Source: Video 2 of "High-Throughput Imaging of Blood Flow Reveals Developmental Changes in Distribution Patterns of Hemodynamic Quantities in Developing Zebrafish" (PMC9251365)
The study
The authors image fluorescent red blood cells in whole living zebrafish at 2 to 6 days post-fertilization (dpf), track the cells, and estimate flow speed, vessel diameter, hematocrit, viscosity and wall shear stress in trunk vessels.

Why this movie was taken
It is the representative recording for 3 dpf (zebrafish #30). The fish is Tg(gata1:dsRed), untreated apart from tricaine anaesthesia and phenylthiourea to block pigment, mounted on its side in agarose. Only dsRed, marking red blood cells, was recorded; vessel walls are not labelled. The black-red-yellow-white colours are probably an intensity scale (not stated). Single panel, head left, tail right, dorsal up. Depths are superimposed in one 2D view. The paper analyses the main axial artery and vein (mid-height in the trunk), the dorsal longitudinal anastomotic vessel (dorsal) and the intersegmental vessels. Recorded at 180 fps for 1000 frames (about 5.6 s), played at real speed; this file has 167 frames. No clock or scale bar.

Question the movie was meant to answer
Where, in which directions and how fast do red blood cells move at 3 dpf, and does this vary with place or time?

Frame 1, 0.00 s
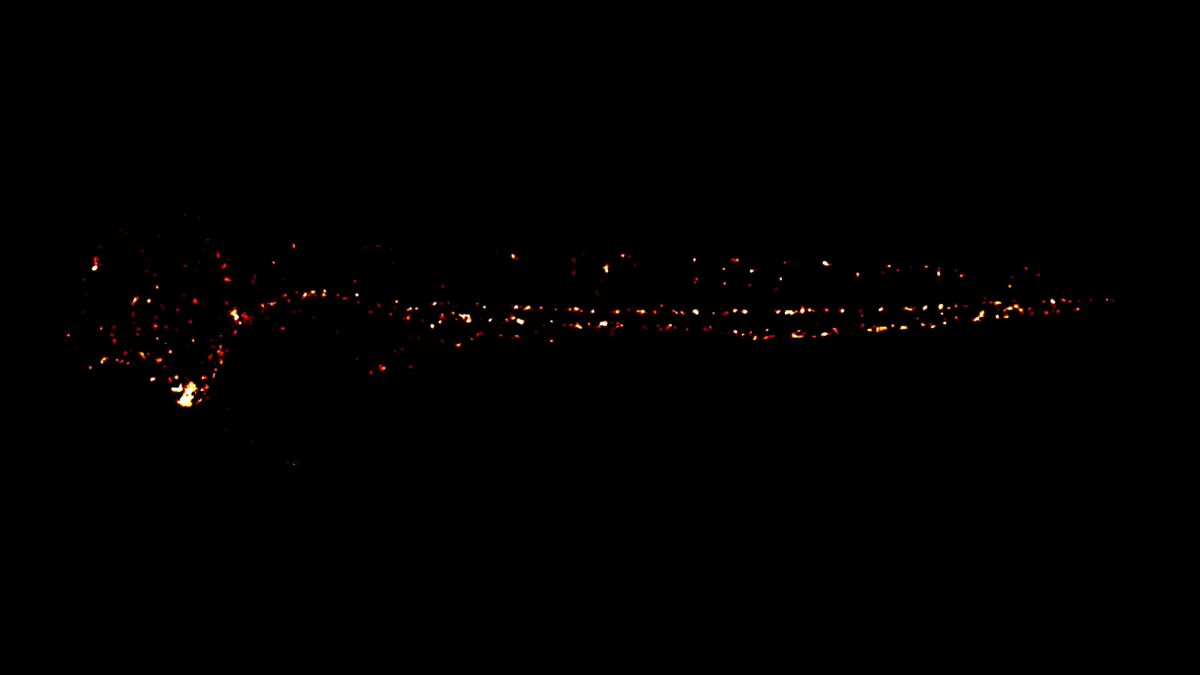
At 3 dpf the zebrafish larva runs a closed single circuit: a two-chambered heart ejects blood through the pharyngeal arch arteries, which supply the head and the dorsal aorta. Aortic blood normally runs tailward, then returns headward through the caudal and posterior cardinal veins, either around the tail-end loop or by way of intersegmental vessels and the dorsal longitudinal anastomotic vessel (DLAV). The gata1 promoter puts dsRed in red cells, mostly nucleated primitive erythrocytes at this age, so each moving cell traces flow through an unlabelled vessel.

The circuit is already perfused from head to tail. Red cells crowd into a saturated mass ventral to the head, where the heart lies; cells strung dorsally and tailward from it probably occupy the common cardinal vein, though arch vessels may overlap in this projection. Along the trunk, two files, presumably aorta above vein, converge near the tail tip, where blood turns back. Few cells occupy the DLAV and intersegmental levels, as expected for narrow vessels that receive a small share of red cells.

One frame gives neither direction, speed nor cardiac phase. The recording will test whether heartbeat-driven pulses reach artery, vein and small vessels equally.

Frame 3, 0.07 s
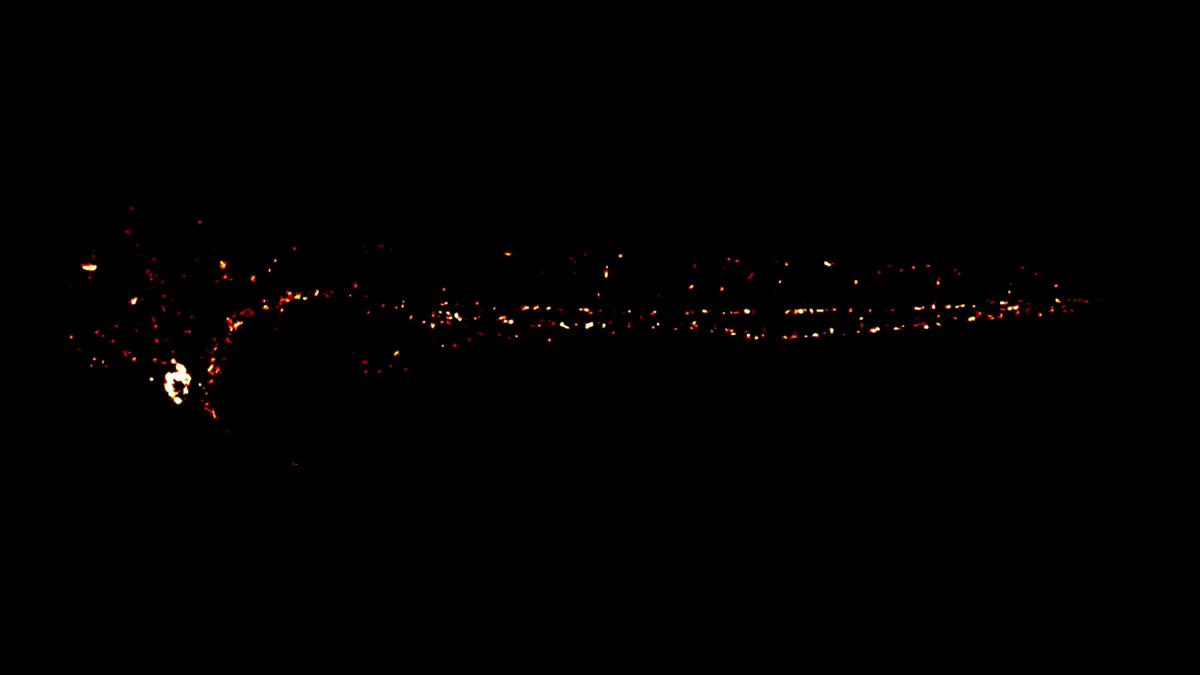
The heart appears to be filling a chamber: within 0.07 s the compact red-cell mass enlarges and shifts headward and dorsally, ending as a ring around a cell-poor centre. My guess is that blood is passing from atrium to ventricle, although unlabelled walls leave the chamber uncertain; background processing could also exaggerate the dark centre.

Behind the heart, the cell stream now reaches farther ventrally toward the yolk, and groups along the arch dorsal to the yolk move headward. Both support the common cardinal vein reading, with blood returning to the heart inlet.

The trunk files now reveal direction. Recognisable groups in the upper file creep tailward, identifying the aorta, while those in the lower file move headward, identifying the vein, at a similar or slightly greater pace. Such slow aortic flow fits ventricular diastole, when the outflow valve is normally shut and elastic recoil sustains the flow. Several intersegmental cells already descend at roughly half the venous pace; DLAV cells move least.

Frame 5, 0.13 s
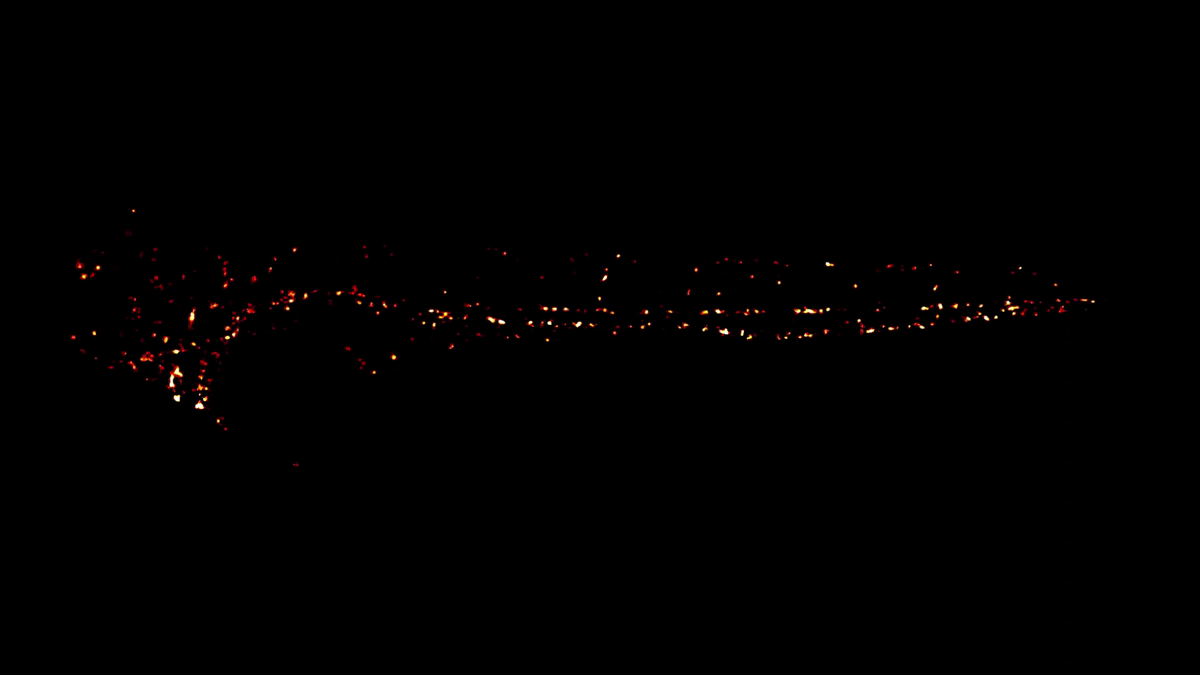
The ventricle now ejects. Over 0.06 s the saturated ring loses its red cells: it first narrows as a streak leaves dorsally and headward, then breaks into a few remnants as cells appear through the pharyngeal region, where the arch arteries should lie. This supports the earlier guess that the filling chamber was the ventricle.

As it empties, the atrium is probably refilling. Cells in the presumed common cardinal vein line up and crowd at its ventral end, the likely heart inlet, consistent with atrial relaxation during ventricular contraction.

The pulse is entering the aorta. Groups that crept tailward in the first half of the interval move about three to seven times farther in the second half, most of all in the anterior trunk, but near the tail only about twice as far. Probably the pressure wave weakens or arrives later along a compliant aorta. Venous groups keep moving headward without a clear surge; intersegmental cells still descend slowly and DLAV cells barely move.

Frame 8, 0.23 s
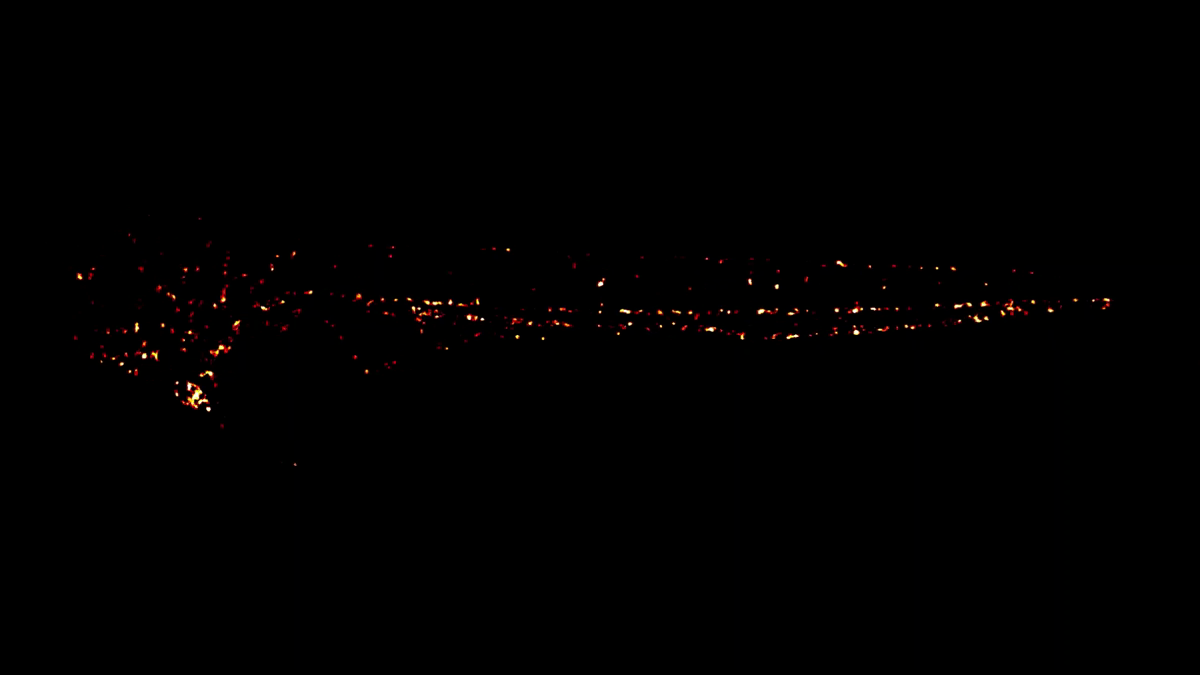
The heart chambers now swap roles: the ventricle finishes ejecting while the atrium probably refills. The last dense ventricular streak heads dorsally and headward by 0.17 s and disperses through the pharyngeal region. Red cells meanwhile gather at the presumed venous inlet, forming a cluster that grows through 0.23 s; a few lie just headward of it, either early entrants to the ventricle or leftovers.

The pulse crests in the aorta. Anterior trunk groups run tailward fastest until 0.20 s and have slowed by 0.23 s; groups farther back cover about half to three-quarters of that distance, and those near the tail about a third. No separate late surge appears at the tail, which favours damping over simple delay; wall stretch and loss of blood into side branches probably both contribute.

Venous groups drift headward at about a quarter of anterior aortic speed or less. Intersegmental cells now show both directions: several descend, as in venous segments, while mid-trunk cells climb, as in arterial ones. The pulse reaches these small vessels too: some descending cells speed up two- to threefold, and a bright DLAV cell, almost still until now, runs tailward several times faster.

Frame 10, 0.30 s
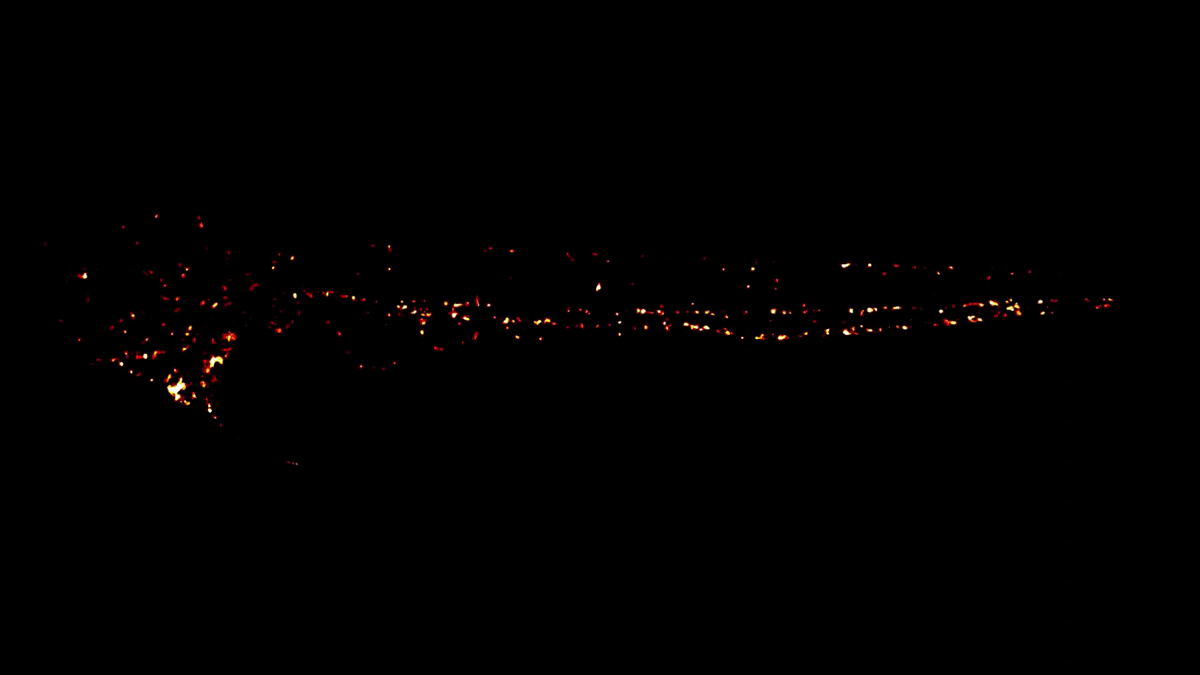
The heart is turning from ventricular relaxation to refilling for another beat. The red-cell cluster at the presumed inlet becomes denser by 0.27 s, then shifts headward and dorsally by 0.30 s, leaving a few cells behind; this repeats the sequence before the first ejection, so the atrium is probably emptying into the ventricle. If so, one cycle takes roughly 0.3 s, though the next ejection must confirm it. Cells in the common cardinal vein advance ventrally and bunch short of the heart, perhaps because atrial contraction briefly holds back inflow.

The aortic pulse is fading along the whole trunk. Between the two halves of the interval, groups slow by roughly a fifth to a third, in mid-trunk and near the tail alike, and anterior groups no longer run far ahead of the rest, so speeds along the aorta become more even. Venous groups keep their headward pace and now match the anterior and mid-trunk aorta. One climbing intersegmental cell slows by about half, and the bright DLAV cell, still moving tailward, slows as well, so the small vessels receive part of the pulse.

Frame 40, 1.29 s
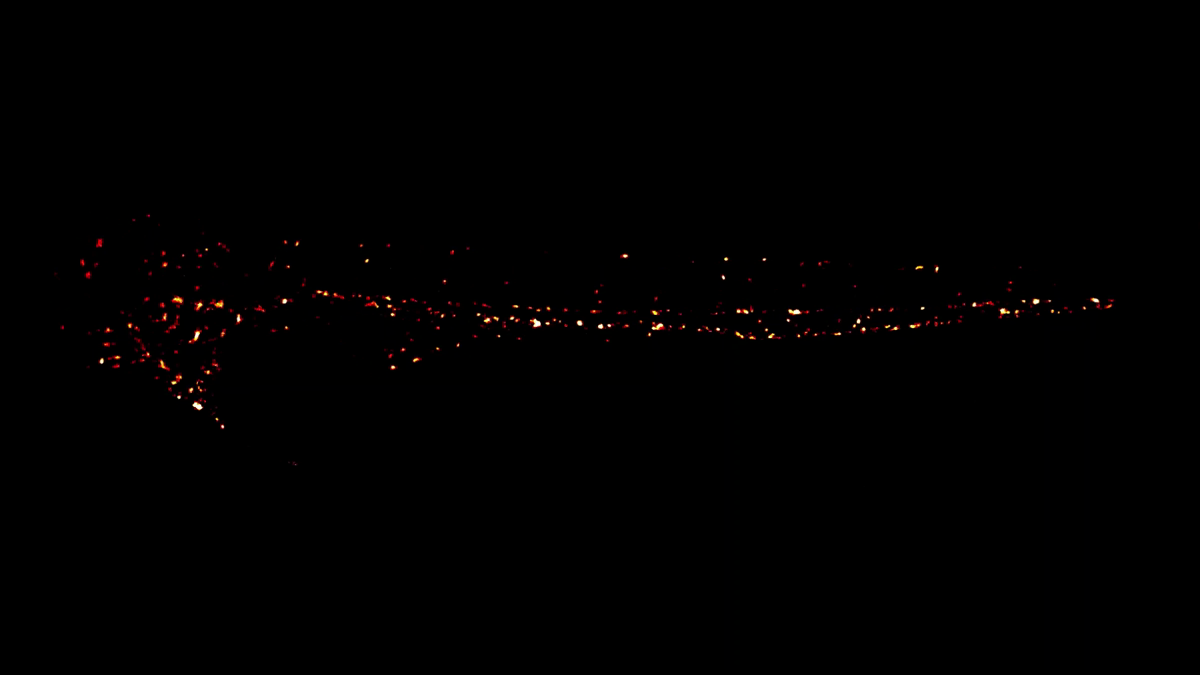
The heart keeps a regular rhythm, and the provisional 0.3 s cycle now holds: matching emptied states recur at 0.99 and 1.29 s, giving a little over 200 beats per minute. Within this beat, red cells gather at the presumed inlet until about 1.13 s, probably filling the atrium, then appear headward and dorsally as a large mass by 1.19 s, probably in the ventricle. That mass breaks up by 1.26 s and is almost gone by 1.29 s, so ejection takes well under half the cycle while a new inlet cluster forms.

The mid-trunk aorta follows this rhythm closely. One recognisable red-cell group runs tailward fastest from 0.99 to 1.06 s, as the previous ejection ends, then slows to a crawl by 1.19 s, consistent with diastolic runoff; the next surge has reached it by 1.29 s. Venous cells continue headward more evenly. DLAV cells move more slowly than either, and not all one way: some go tailward and others headward, each within its own stretch between intersegmental vessels. Perfusion looks sustained from beat to beat, with pulsatility strongest in the aorta.

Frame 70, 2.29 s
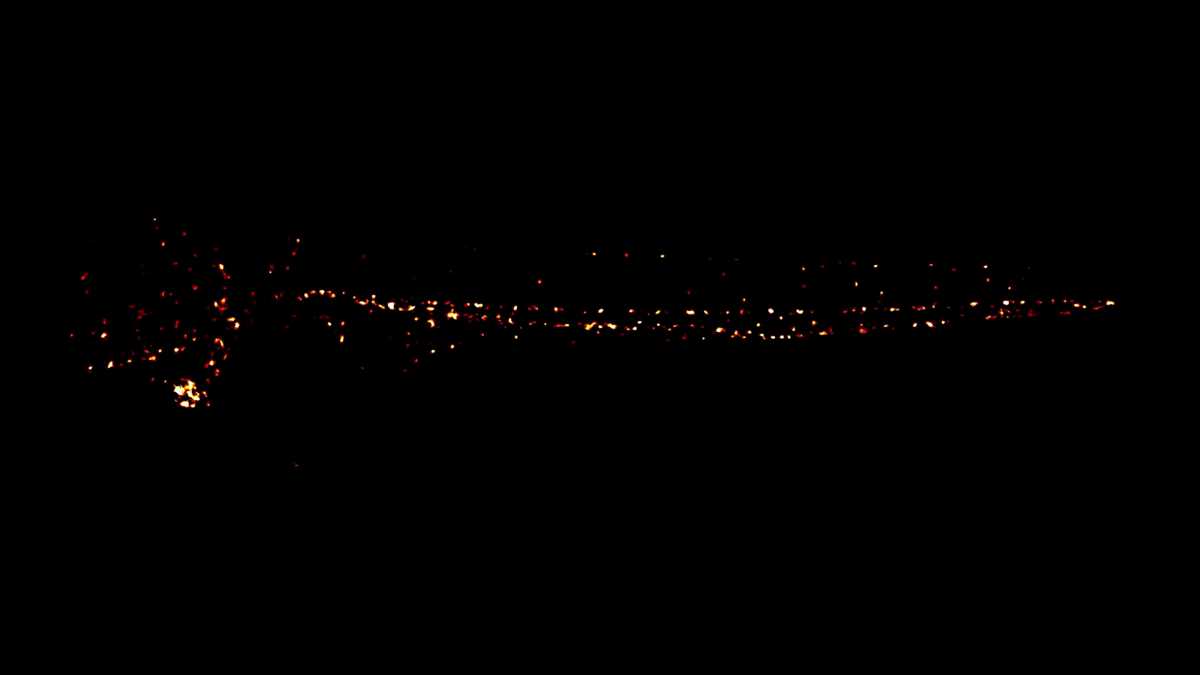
The circulation is in a steady state: about three beats after the last view, the heart is still cycling at roughly 0.3 s, with no sign of slowing or of cells pooling in the trunk. Red cells leave the inlet cluster and fill the presumed ventricle from 1.99 to 2.05 s; ejection scatters them mainly between 2.09 and 2.12 s, and the presumed atrium then refills until 2.29 s.

While the ventricle fills, cells in the common cardinal vein keep descending toward the heart, although a gap opens ahead of them as the inlet cluster moves on. A few cells ventral and tailward of the inlet behave differently: they hold almost still from 2.02 to 2.09 s and are gone by 2.19 s. If atrial contraction holds back inflow, it does so mainly along this ventral approach.

A mid-trunk aortic group barely moves before ejection, then runs tailward after 2.12 s. DLAV cells in separate stretches also speed up after 2.12 s, one moving tailward and another headward. The pulse probably reaches the DLAV, weakened, through arterial intersegmental vessels.

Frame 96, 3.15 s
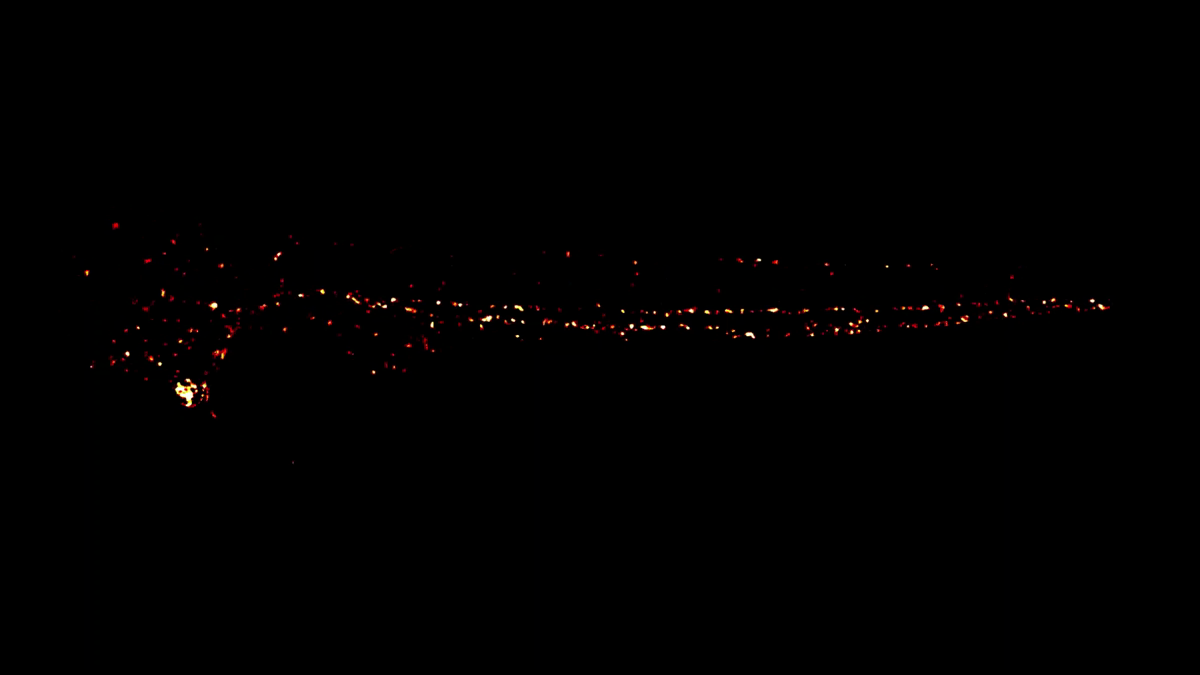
The circulation stays in steady state over roughly three more beats: the heart holds its 0.3 s cycle, and the filling state at 2.85 s recurs at 3.15 s. Blood now shows more clearly how it queues at the inlet. A small red-cell group stays just tailward of the main mass while that mass shifts headward into the presumed ventricle (2.85 to 2.95 s). Once ejection has dispersed the mass at 2.98 s, cells move headward from the inlet and the next cluster builds from 3.05 s. This suits the atrium relaxing as the ventricle ejects, although the waiting group could be an atrial remainder.

Red cells also trace a loop ventral to the anterior trunk, probably the subintestinal vessels over the yolk. Two cells on its ventral edge creep headward throughout the beat without an obvious surge, as expected for venous flow. The DLAV cells that could be followed move tailward only about a sixth to a quarter as fast as mid-trunk venous cells, so the differences between vessels persist.

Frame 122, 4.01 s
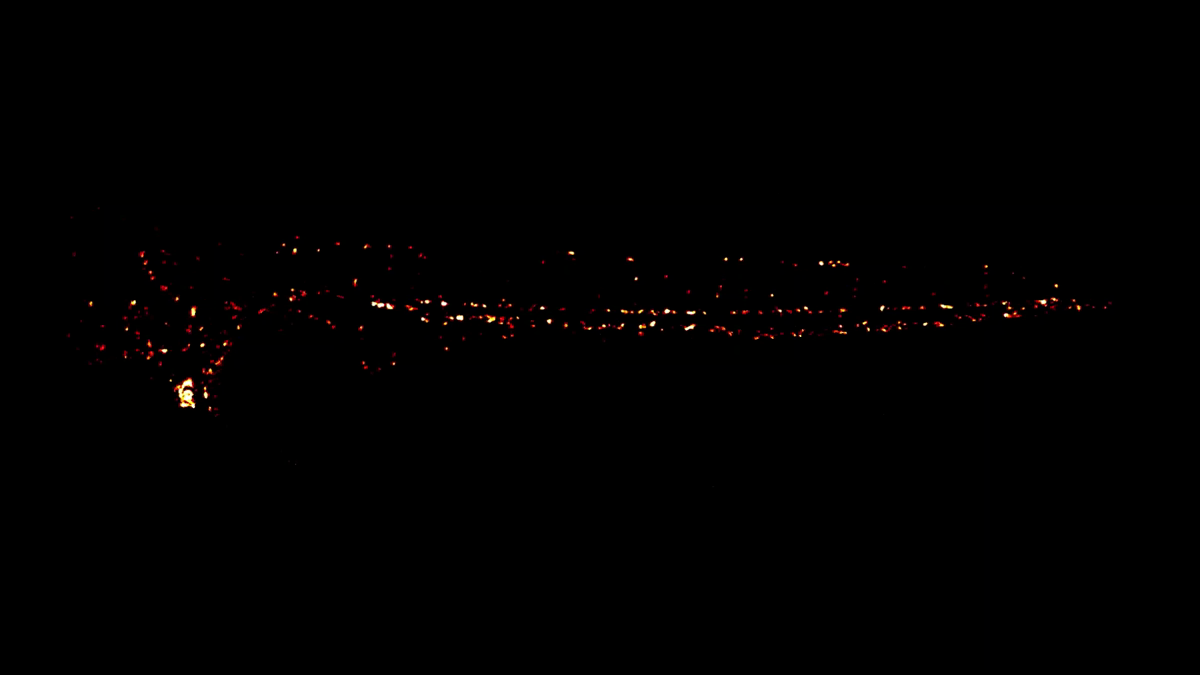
The circulation remains in steady state: about three beats later the heart still cycles at roughly 0.3 s, and the inlet now shows a clear stop-and-go handover. As red cells expand the presumed ventricular mass (3.74 to 3.78 s) and ejection begins (3.81 s), bright groups in a file ventral and tailward of the inlet hardly move, while cells in the common cardinal vein on the dorsal side keep descending. By 3.84 s the ventricle has broken up and the waiting cells bunch headward; by 3.91 s their file is nearly empty and a new inlet cluster has formed. Atrial relaxation probably admits the waiting blood. Files of cells then cross the pharyngeal region, as expected for ejected blood in the arch arteries.

Mid-trunk venous cells never stop: their headward speed varies by less than twofold within this beat, so the inlet's stop-and-go is strongly smoothed there. DLAV cells are slower but do feel the pulse: from about 3.84 to 3.91 s several speed up, some tailward and some headward according to their stretch of vessel. More red cells now occupy the anterior DLAV level than at 3.15 s, probably reflecting chance entry of sparse cells into narrow vessels rather than altered flow.

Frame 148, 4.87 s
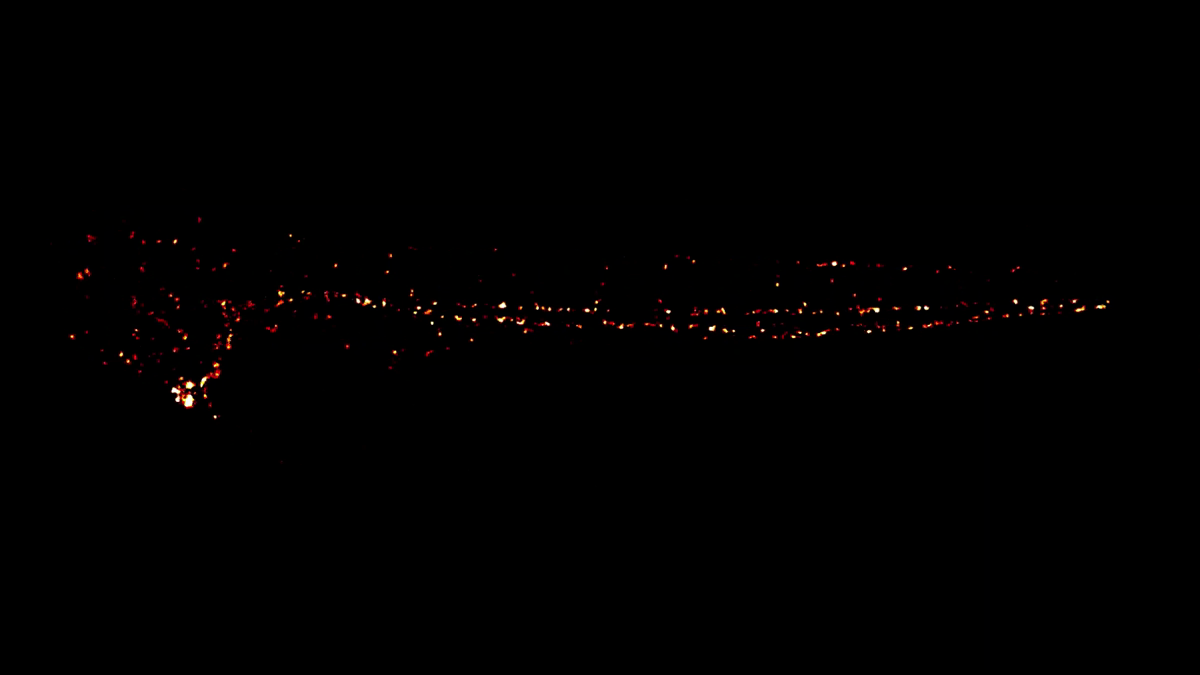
The circulation keeps its steady rhythm for about three more beats, and the 0.3 s cycle still holds: red cells stand headward of the inlet at 4.57 s and again at 4.87 s. Between these times they fill the presumed ventricle (4.61 to 4.67 s), scatter by 4.70 s, and a new inlet cluster builds from 4.77 s.

Blood approaches the inlet by two routes in this beat. A file on its ventral, tailward side nearly stalls while the ventricle fills, bunches at 4.70 s and is gone by 4.77 s, probably drawn into the relaxing atrium. It may belong to the contralateral common cardinal vein or to yolk return. Cells from the dorsal side then descend and queue by 4.87 s, ready for the next beat.

After ejection, red cells fill out the anterior aorta, and a mid-trunk aortic group that had barely moved advances tailward from 4.70 to 4.77 s. In the DLAV the brightest cell creeps only slightly tailward, but a mid-trunk cell runs tailward and an anterior one headward in a surge from 4.70 to 4.84 s, briefly at close to venous speed. Flow there is therefore slow on average yet follows the heartbeat, with direction set locally.

